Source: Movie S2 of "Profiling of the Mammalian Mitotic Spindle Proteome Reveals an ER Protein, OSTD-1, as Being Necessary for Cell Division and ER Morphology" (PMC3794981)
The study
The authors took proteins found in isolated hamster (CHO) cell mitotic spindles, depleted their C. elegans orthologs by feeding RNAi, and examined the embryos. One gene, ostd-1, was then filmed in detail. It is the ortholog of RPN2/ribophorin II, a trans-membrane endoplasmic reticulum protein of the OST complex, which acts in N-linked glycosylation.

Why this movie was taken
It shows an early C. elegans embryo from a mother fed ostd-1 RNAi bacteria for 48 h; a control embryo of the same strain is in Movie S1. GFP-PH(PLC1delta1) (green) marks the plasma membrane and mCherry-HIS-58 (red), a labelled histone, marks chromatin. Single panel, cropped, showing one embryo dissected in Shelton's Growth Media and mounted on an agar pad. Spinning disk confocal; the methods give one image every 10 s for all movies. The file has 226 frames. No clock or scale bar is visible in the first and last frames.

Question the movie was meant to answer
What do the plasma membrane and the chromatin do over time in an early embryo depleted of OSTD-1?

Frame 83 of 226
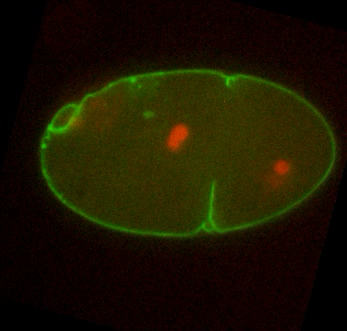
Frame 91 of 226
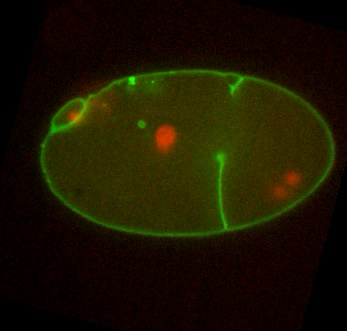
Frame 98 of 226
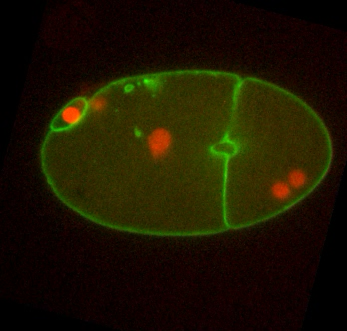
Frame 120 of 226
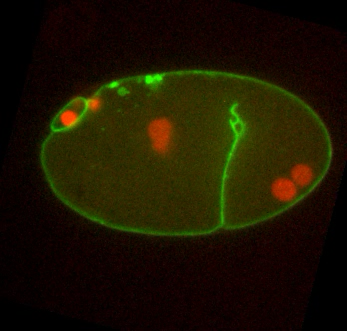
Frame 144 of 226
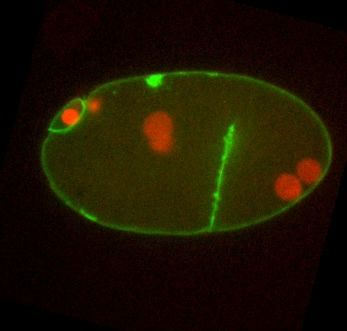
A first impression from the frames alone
The partition opens beside the cortex, not where the two furrows met. Frames: by 97-98 the two furrows meet at a PH-lined pocket near mid-width. By 103 membrane continues beyond the pocket to the shallow-side cortex. In 110-116 the gap appears next to that cortex, while the stretch beyond the pocket stays attached to the deep sheet and ends freely. Simple furrow regression should reopen the last-closed point and pull the shallow furrow back to its own side. Inference: a new perforation, rupture or fusion-like event may have released the sheet from the shallow side. Alternatively, an eccentric ring opening that never closed lay out of plane and its edge swept through this section. The notes treat this as ordinary regression; the site of opening makes that less certain.

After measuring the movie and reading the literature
Failing division wall: last gap slides off-centre
In one worm embryo the weakest spot in the failing wall between two daughter cells moved, in the filmed section, from mid-width towards one edge before the wall shrank back; this fits an off-centre opening that never closed firmly, though a brief seal followed by a new hole is not excluded.

First, the limits. This is one embryo in one focal plane. The deciding tests, a z-stack, a ring marker or cytoplasmic exchange, cannot be run on this file, and one measurement goes against the reading preferred here.

In this ostd-1-depleted embryo a deep lower furrow and a shallow upper furrow seem to build one partition, which then comes free near the upper cortex. The first reader saw that correctly. The gap is visible beside the shallow-side cortex from about frame 104 and clear of bridging signal from 116.

The puzzle assumed the furrows had already met at the mid-width pocket. The pixels do not support this: at frames 97-98 the bridge above the pocket is about a quarter to a third as bright as the sheet and twice as wide. The line passes half intensity throughout in frame 100 only.

The weakest row then shifts from above the pocket to y 97-99 and to about y 90. The bright front of the deep sheet climbs past the pocket from y 138 at frame 97 to y 100 at frame 107. The stretch taken for old partition loses signal until frame 104 and brightens again at 106-107. Signal gained exceeds that lost above, so collapse of the upper stretch does not account for it alone. After about frame 116 the sheet shortens from its upper end.

The same measure in 2 of 2 embryos that close, control S1 and ostd-1 S3, finds a nearly fixed weak point that fills to most of sheet intensity.

The best reading, an inference at about 62%, is an off-centre opening that never closed firmly, slid to the shallow side and regressed from there. Against it, the dimmer edge of the sheet recedes from the cortex in frames 101-104, the weakest row jumps in one frame, and the break is first seen between a short stub and the sheet. A brief seal and a new hole therefore remain possible, about 18-20%, as does rotation of the ring through the plane. The refocus at frames 91-92, as the pocket appears, limits comparison across that point but not within 98-123.

The paper says this furrow ingresses but fails to complete, notes membrane protrusions, and shows a similar stage under "Furrow Completion". Figures 2 and 4 add nothing on closure. Off-centre closure is normal in this zygote and late regression is known after zen-4 depletion. What is left is a finer description of a known kind of failure, in one embryo, with its cause untested.

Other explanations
1) Brief seal, then a new hole or tear near the cortex, about 20% (raised after the last check). For: near-continuous line at frame 100; the gap first appears between a stub and the sheet at y 98; the dim edge recedes from the cortex in 101-104 (y 100 to 107); cortex-side peak drops 65 to 29 in one frame; the sheet brightens above normal (130-139), as compaction would give. Against: the bridge reaches only about half of sheet intensity; the bright front moves towards the cortex throughout; membrane signal gained exceeds that lost above.
2) Rotation or tilt of the plane sweeping another part of a still-open ring through the section, about 15% as sole cause. For: membrane signal enters the section; compressed embryos can rotate (stated in PMC10709429). Against: nuclei, polar body and outline hold nearly still in 98-123.
3) Focus or bleaching artefact, about 3%. Against: no focus jump in the window; the lower sheet stays near 90-104.

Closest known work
Nearest: PMC10709429 (opened, passages): 4D imaging of off-centre ring closure in this zygote, and zen-4 knockdown rings that ingress then regress. Same: eccentric closure, regression. Left as new: in one ostd-1 embryo, the weak point moving to the shallow side before regression from that side.
PMC12013513 (opened, passages): anillin and unilateral furrowing, leading and lagging edges; same geometry, no ostd-1.
PMC3653792 (opened, passages): OST depletion; about 50% of ribo-1 RNAi embryos show cytokinesis failures; opening site not described in the passages read.
PMC6679584 (opened, passages): sec-6 and rab-5 depletion; meiotic furrows that fail to complete and regress.
No paper on a new cortex-side hole in a sealed two-cell partition was found (searches 19-21, 23-25, 27).

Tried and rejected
Recoil as a clean test against tearing: my first draft said the end moved only towards the cortex; at a lower threshold it first recedes (101-104), so the test is mixed. Cytoplasmic green difference between the two sides as a seal test: 6.8 at frame 88, drifting to 2-3 without a step, uninformative. S7 and S10 as replicates: no membrane marker; S10 shows a late, ambiguous indentation. Rows above about y 86 were not used to place the gap because of cortex signal. Focus or splice artefact: only the 91-92 refocus.

